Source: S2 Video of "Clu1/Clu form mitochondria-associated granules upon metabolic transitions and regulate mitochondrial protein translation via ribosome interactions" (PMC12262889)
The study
The authors examine the Clustered mitochondria protein family (Clu in Drosophila melanogaster, Clu1 in budding yeast), asking where these proteins sit in the cell under different metabolic conditions, what they associate with, and how they relate to mitochondria and mRNA translation.

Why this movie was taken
It is a live recording of egg chambers dissected from two-day-old female flies and kept in culture, with insulin added to the medium. The flies carry a GFP-tagged endogenous Clu (GFP-Clu trap line), so green shows where Clu protein is; there is no other marker. Egg chambers contain nurse cells and follicle cells, but the movie does not label them. Single panel, more than one egg chamber in the field. One frame per minute, with a printed clock running from 0 to 62 min. No scale bar is visible in the frames supplied; the insulin dose is not stated for this movie (200 µg/mL in related experiments). No untreated control is shown.

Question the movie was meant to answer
Does the distribution of GFP-Clu in dissected egg chambers change after insulin is added, and if so, when and where?

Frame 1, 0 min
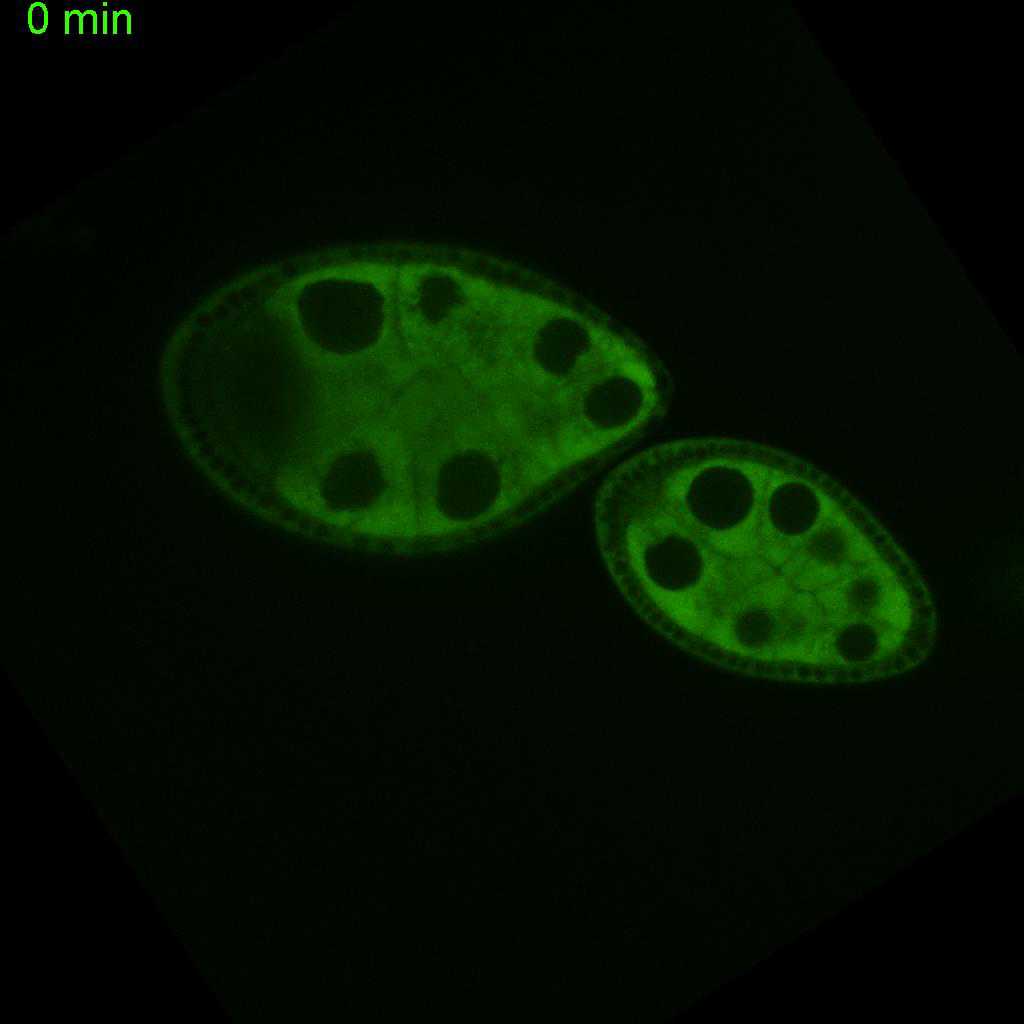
Each egg chamber is a germline cyst of fifteen polyploid nurse cells and one oocyte, wrapped in a somatic follicular epithelium. The nurse cells make RNA, protein and organelles and pass them to the oocyte through ring canals, so their growth and translation are tuned to nutrition, largely through insulin signalling. Clu is a cytoplasmic protein that in other work associates with mitochondria, ribosomes and mRNA. In nurse cells of well-fed flies it gathers into mitochondria-associated particles, which disperse under starvation or stress. The experiment asks whether insulin alone can make dispersed Clu assemble again in isolated tissue.

At the start Clu is dispersed. GFP-Clu fills the nurse-cell cytoplasm as a nearly even haze, with no distinct bright particles even in the close-up. It is excluded from the large round nuclei and leaves the nurse-cell borders as thin dark seams. The follicle cells carry much less signal around their own dark nuclei, and the oocyte, at the posterior end away from the tapered tip of the larger, older chamber, is dim too. Dissection and culture without insulin may have dispersed earlier particles, but this frame cannot show that; particles below the resolution limit would also look diffuse.

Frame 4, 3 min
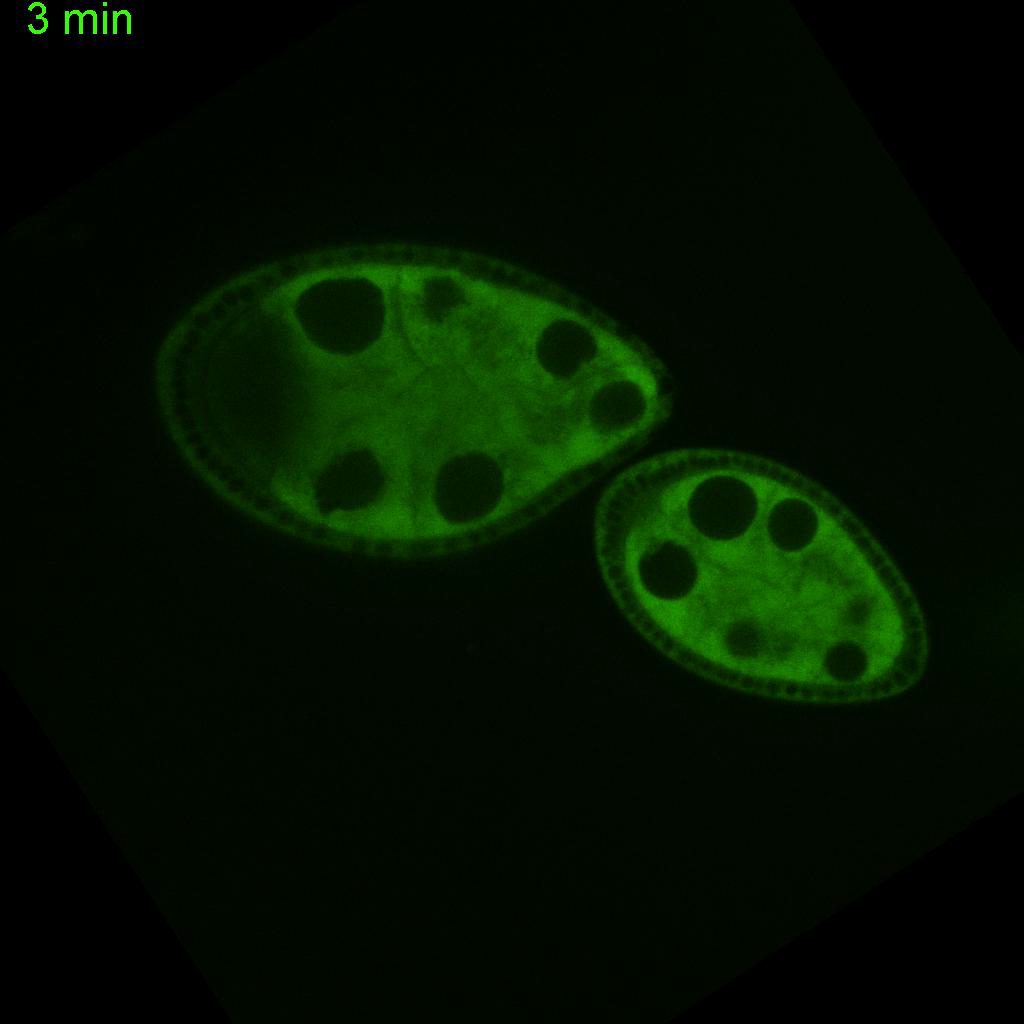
Clu stays dispersed through these first three minutes. GFP-Clu remains a nearly even haze in the nurse-cell cytoplasm of both chambers, with no bright particles and no new enrichment around nuclei, along nurse-cell borders or in the follicle cells. The younger chamber shifts and tilts slightly, so its fading nurse-cell borders and the changing size of some nuclei reflect a different optical section rather than remodelling of the cyst.

This lack of change does not yet mean that the cells fail to respond. In other insulin-responsive cells, the receptor activates PI3K and Akt within minutes, but nothing here reports that signalling. If insulin does drive Clu assembly, a lag would be expected: the hormone probably has to pass the follicular epithelium to reach the germline, and the downstream changes in metabolism or translation that might recruit Clu into particles would take longer. Assemblies too small to resolve could also already be forming.

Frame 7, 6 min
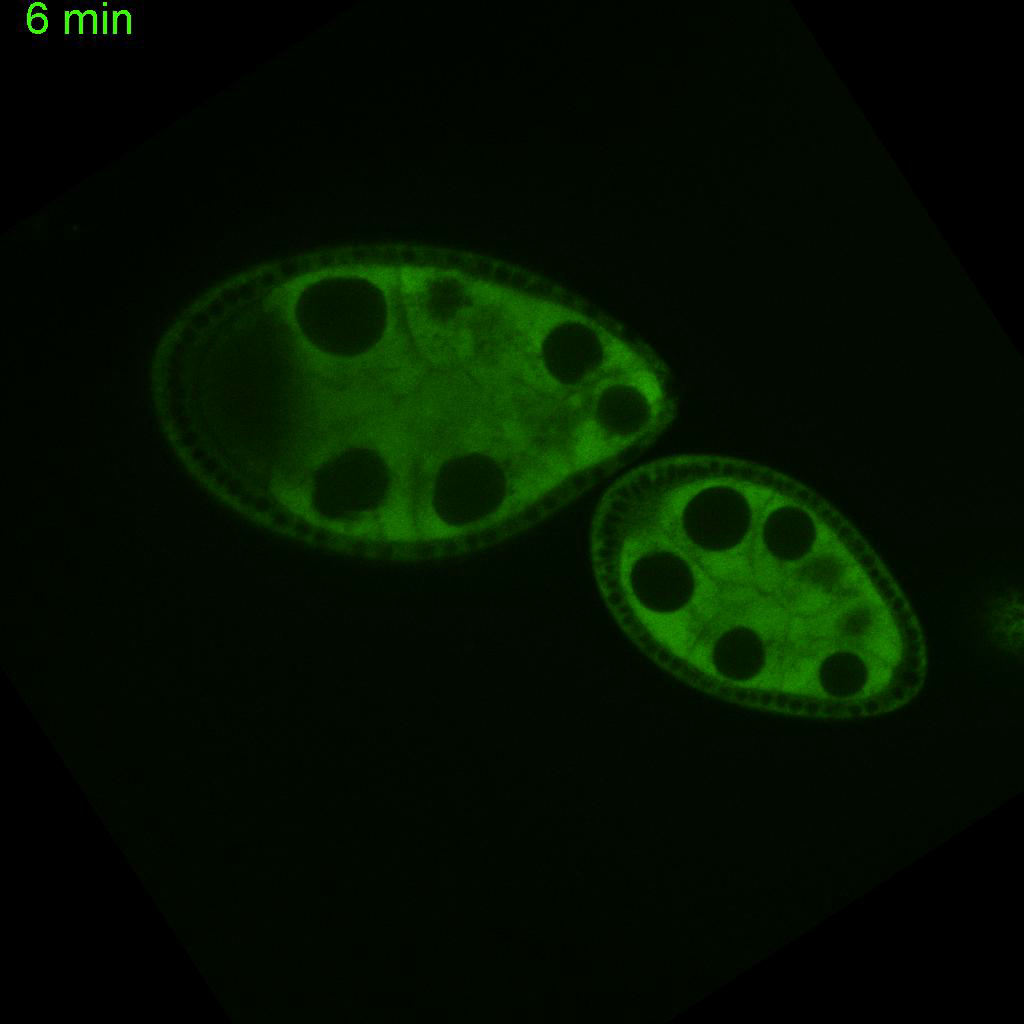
Clu is still mostly dispersed at 6 min. GFP-Clu remains a nearly continuous haze through the nurse-cell cytoplasm of both chambers, and the follicle cells and oocyte stay dim. The larger chamber's anterior nurse cells show slightly uneven signal, including a small brighter patch between two nuclei. That part of the cytoplasm was already uneven at 3 min, and the patch is too faint and isolated to count as particle assembly. It could be the first local clustering, or simply cytoplasm squeezed between organelles.

The younger chamber keeps drifting through the optical section, so its nurse-cell nuclei and borders sharpen without the cells having changed. If insulin does act on Clu, the response therefore takes longer than six minutes to become visible. That delay would fit a step downstream of receptor activation, such as a change in translation or mitochondrial metabolism, but slow hormone penetration would look the same.

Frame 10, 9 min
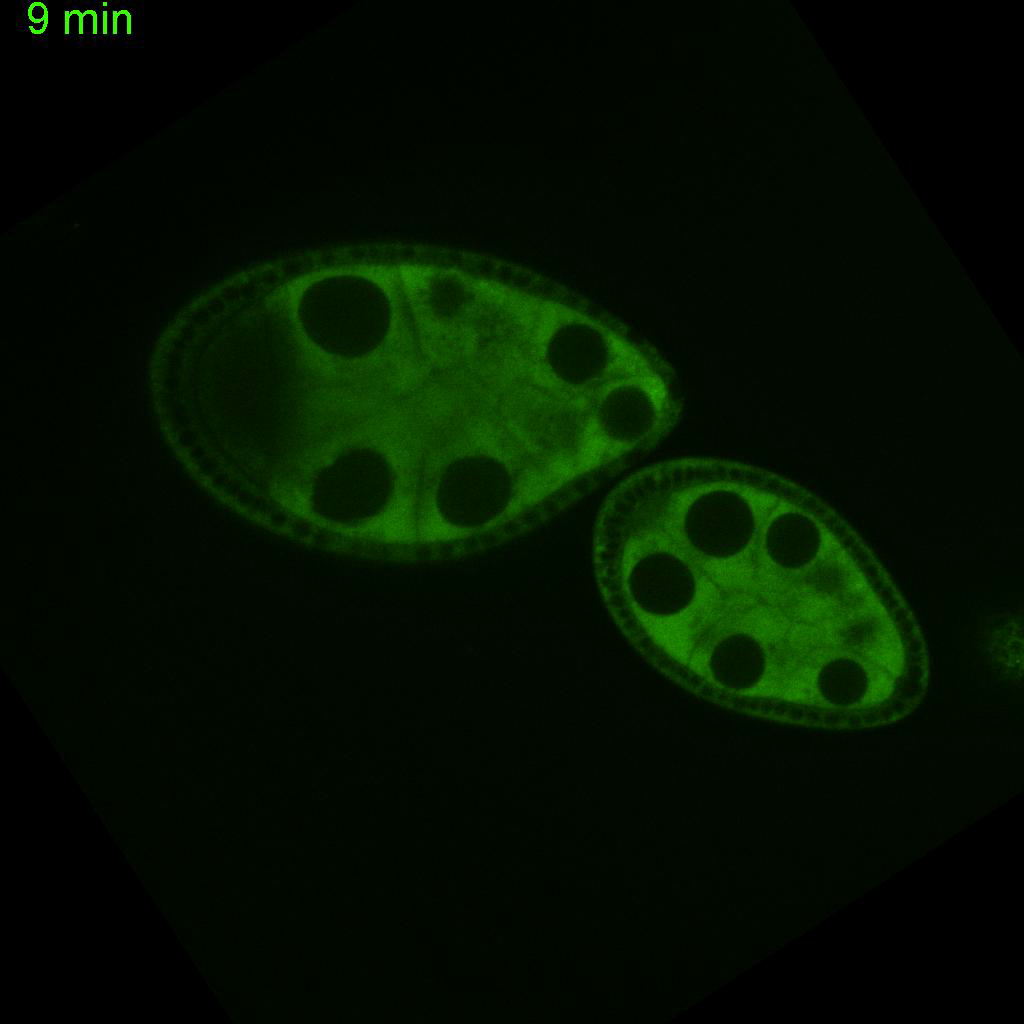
The germline still keeps Clu dispersed at 9 min, but the follicle cells may be starting to gather theirs. In the nurse cells of both chambers, GFP-Clu remains a nearly even haze around the nuclei. The small patch between two anterior nuclei of the larger chamber is still there, about as bright as at 6 min. It is a broad smudge that neither sharpens nor is joined by others, so it is more likely a pocket of Clu-rich cytoplasm than an early particle.

In the younger chamber, the follicular epithelium looks slightly more speckled by 8 and 9 min, most clearly in the taller cells beside the oocyte, where a few faint points stand out from the dim cytoplasm. The posterior follicle cells of the larger chamber begin to show similar points, and so does the epithelium of a third chamber that just catches the section. The points are close to the noise, and a small focal shift could also reveal them, so they count as assembly only if they persist and brighten. If they do, an early follicle-cell response would make sense, because these cells face the medium directly and probably meet insulin before the germline. A difference in sensitivity between the cell types could give the same order.

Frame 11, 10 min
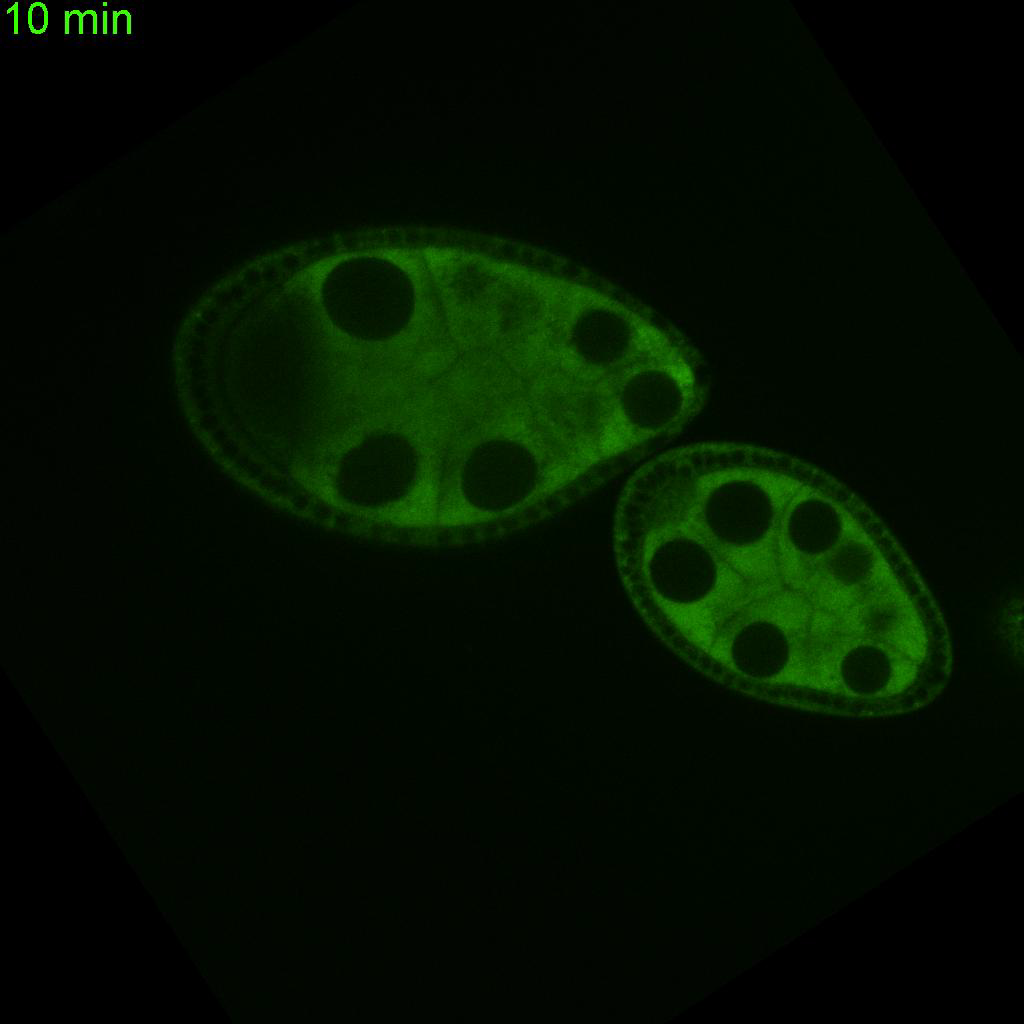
The nurse cells still hold Clu in its dispersed state at 10 min. GFP-Clu remains a smooth haze in the germline of both chambers, without particles in the cytoplasm or around the nuclei. Both chambers shift together and the optical section changes slightly, so the sharper nurse-cell borders, the extra nucleus coming into view in the younger chamber, the loss of the small anterior patch and the slightly dimmer haze are not remodelling of the cyst. The brighter cytoplasm at the larger chamber's anterior tip was there before and is not breaking up into points.

The follicle cells make a stronger case for early Clu clustering. The points persist in the tall cells beside the younger chamber's oocyte, and along the larger chamber's posterior epithelium they are now clearly more numerous than in the opening minutes. The rise began before this shift, so refocusing does not explain all of it. If they keep brightening, the epithelium is gathering Clu before the germline does. Dim cytoplasm squeezed between the closely packed nuclei of these small cells could still give part of the texture, and faint points are easier to see against their low haze.

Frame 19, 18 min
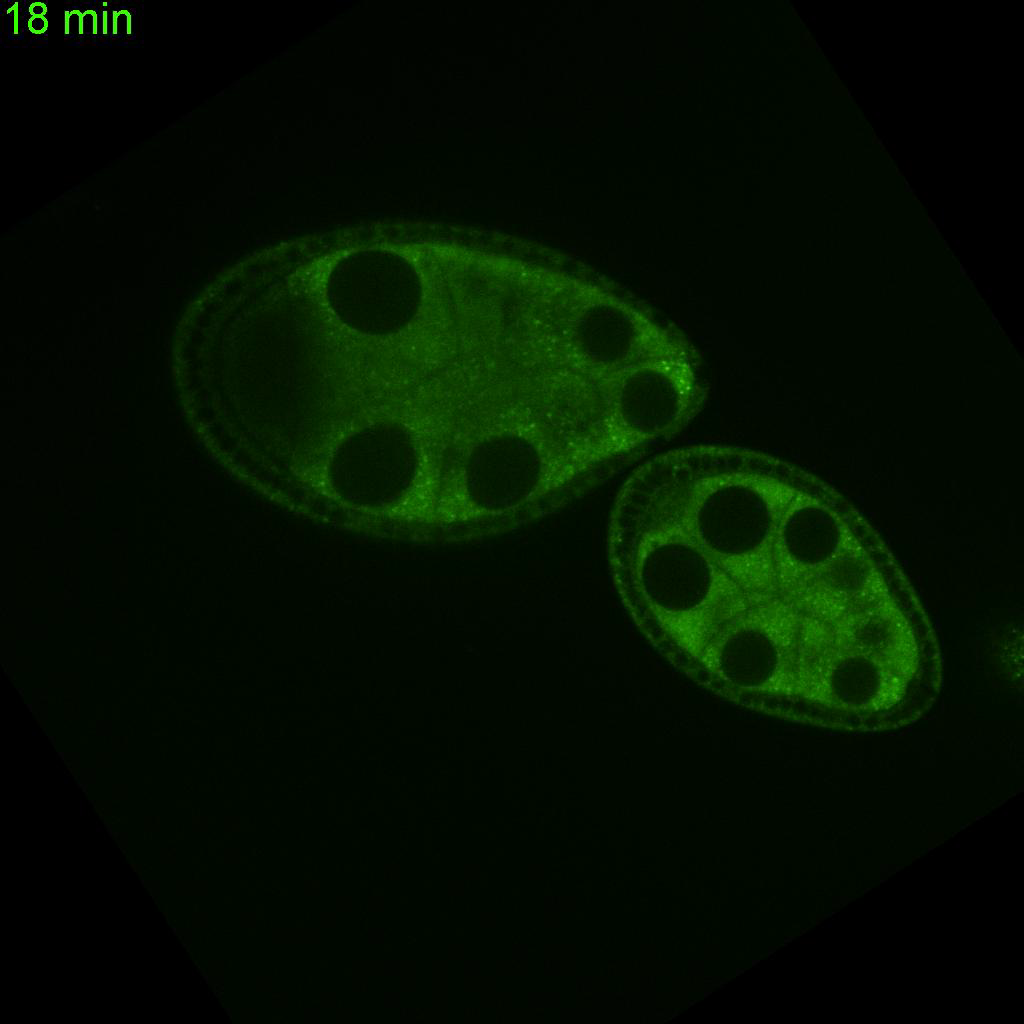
The nurse cells have now begun gathering Clu into particles, the first clear germline response. In the larger chamber, GFP-Clu turns grainy in the anterior nurse cells at about 12 to 13 min. The grains sharpen into separate points over the next few minutes and appear around the nuclei of the more posterior nurse cells by about 15 to 16 min. The younger chamber follows at about 15 to 17 min, with finer points that are clearest toward its anterior end. The oocyte shows none. The follicle cells' points have persisted and brightened a little, which supports an epithelial response that started slightly before the germline's.

The points probably form from existing Clu: they appear within minutes while the haze between them dims by a few percent in both chambers, though bleaching could contribute. Anterior cells may lead because their signal was already brighter, so Clu there might sit closer to an assembly threshold, or because insulin reaches them sooner. The timing fits a delayed insulin response; in other work insulin restores particles within 15 min to follicles from starved flies (PMC12136168). Without an untreated control, however, culture itself could be the trigger here.

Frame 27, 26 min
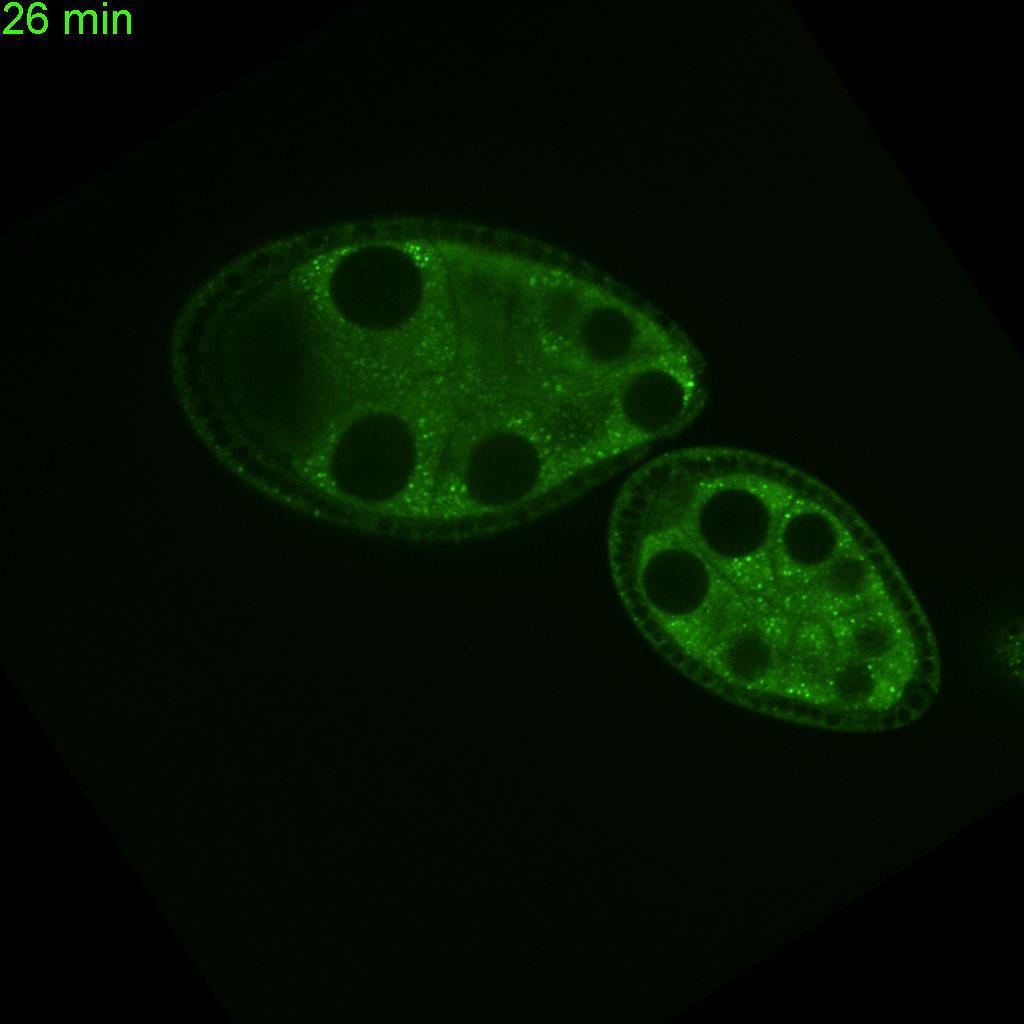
The nurse cells keep assembling Clu, and the response now extends through most of the sectioned germline. In the younger chamber, the fine grain at 18 min resolves into distinct particles by about 21 to 22 min, which become brighter and more numerous by 26 min. In the larger chamber, particles strengthen around the big nuclei next to the oocyte, so the early anterior lead is narrowing. Some nuclei shrink as the optical section drifts, but focus alone would hardly produce a steady gain across many cells in both chambers.

Particles probably grow by recruiting Clu from the remaining haze, which keeps dimming slightly in the younger chamber, or by fusing; one frame per minute cannot distinguish these. They are densest around nuclei and in peripheral cytoplasm, perhaps where mitochondria or ribosomes are concentrated, though neither is labelled. The follicle cells are assembling Clu too. Small points brighten in the basal cytoplasm of the epithelium around both posterior ends, although these cells hold less Clu and their particles are fainter than the germline's. The oocyte shows no clear particles, so the response is shared by soma and nurse cells but not by the oocyte, as in other work where oocytes lack particles (PMC12136168).

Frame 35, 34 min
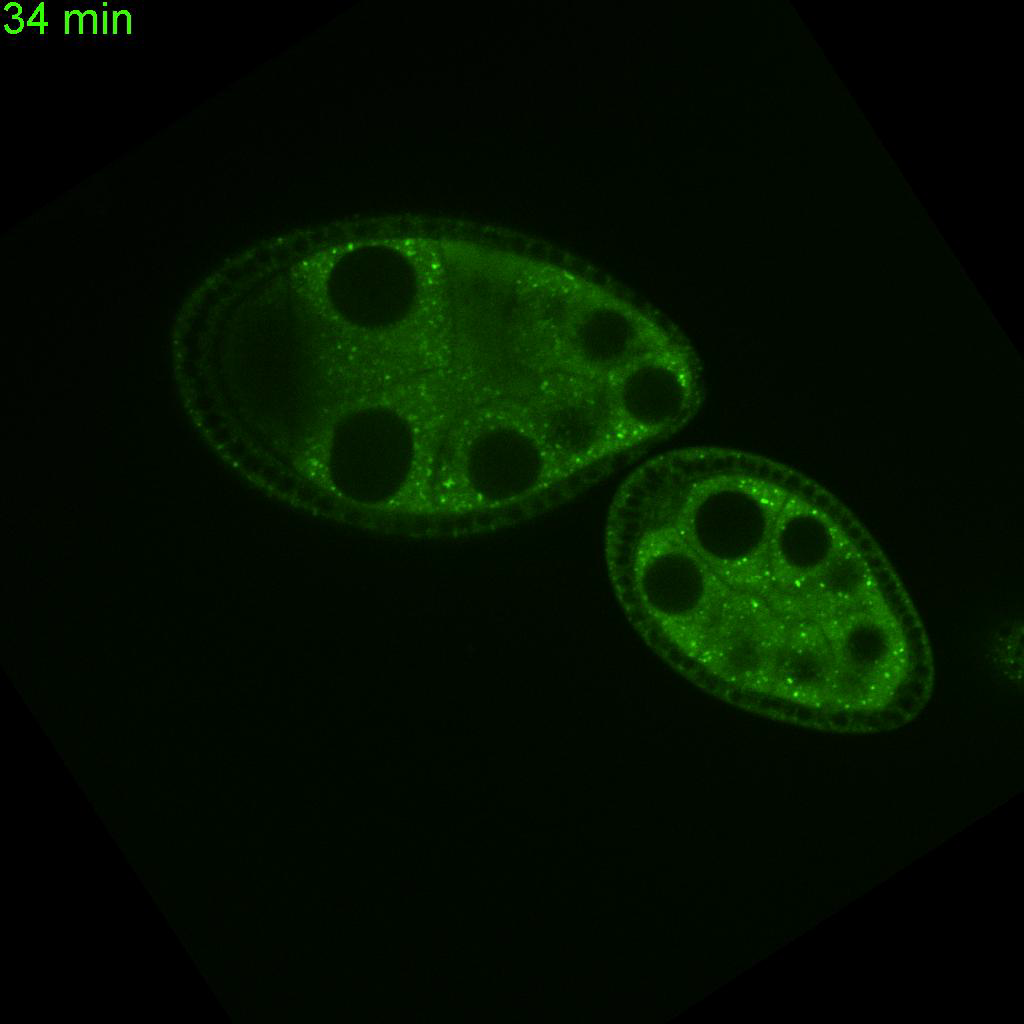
The larger chamber's nurse cells now hold their Clu particles rather than spreading the response further, while the younger cyst has passed its peak and may be starting to lose them. In the younger chamber, the many points of 26 to 29 min become fewer by 31 to 34 min, first and most at the anterior end. The remaining ones are no larger or brighter than before, so there is no clear sign that the lost particles merged into bigger ones. The haze between them stops dimming and recovers slightly, which suggests that some Clu is returning to the soluble pool. The optical section also drifts, as the changing anterior nuclei show, so some particles may simply have left the plane.

In the larger chamber, particles remain around the posterior nuclei and at the anterior tip without a clear further gain, perhaps a balance between particles and the soluble pool. Much Clu stays diffuse in both chambers, so assembly is partial. Persistence for over fifteen minutes argues against a brief flicker of clustering. The oocyte still lacks clear particles, but the follicle cells around both posterior ends keep theirs as small points in basal cytoplasm.

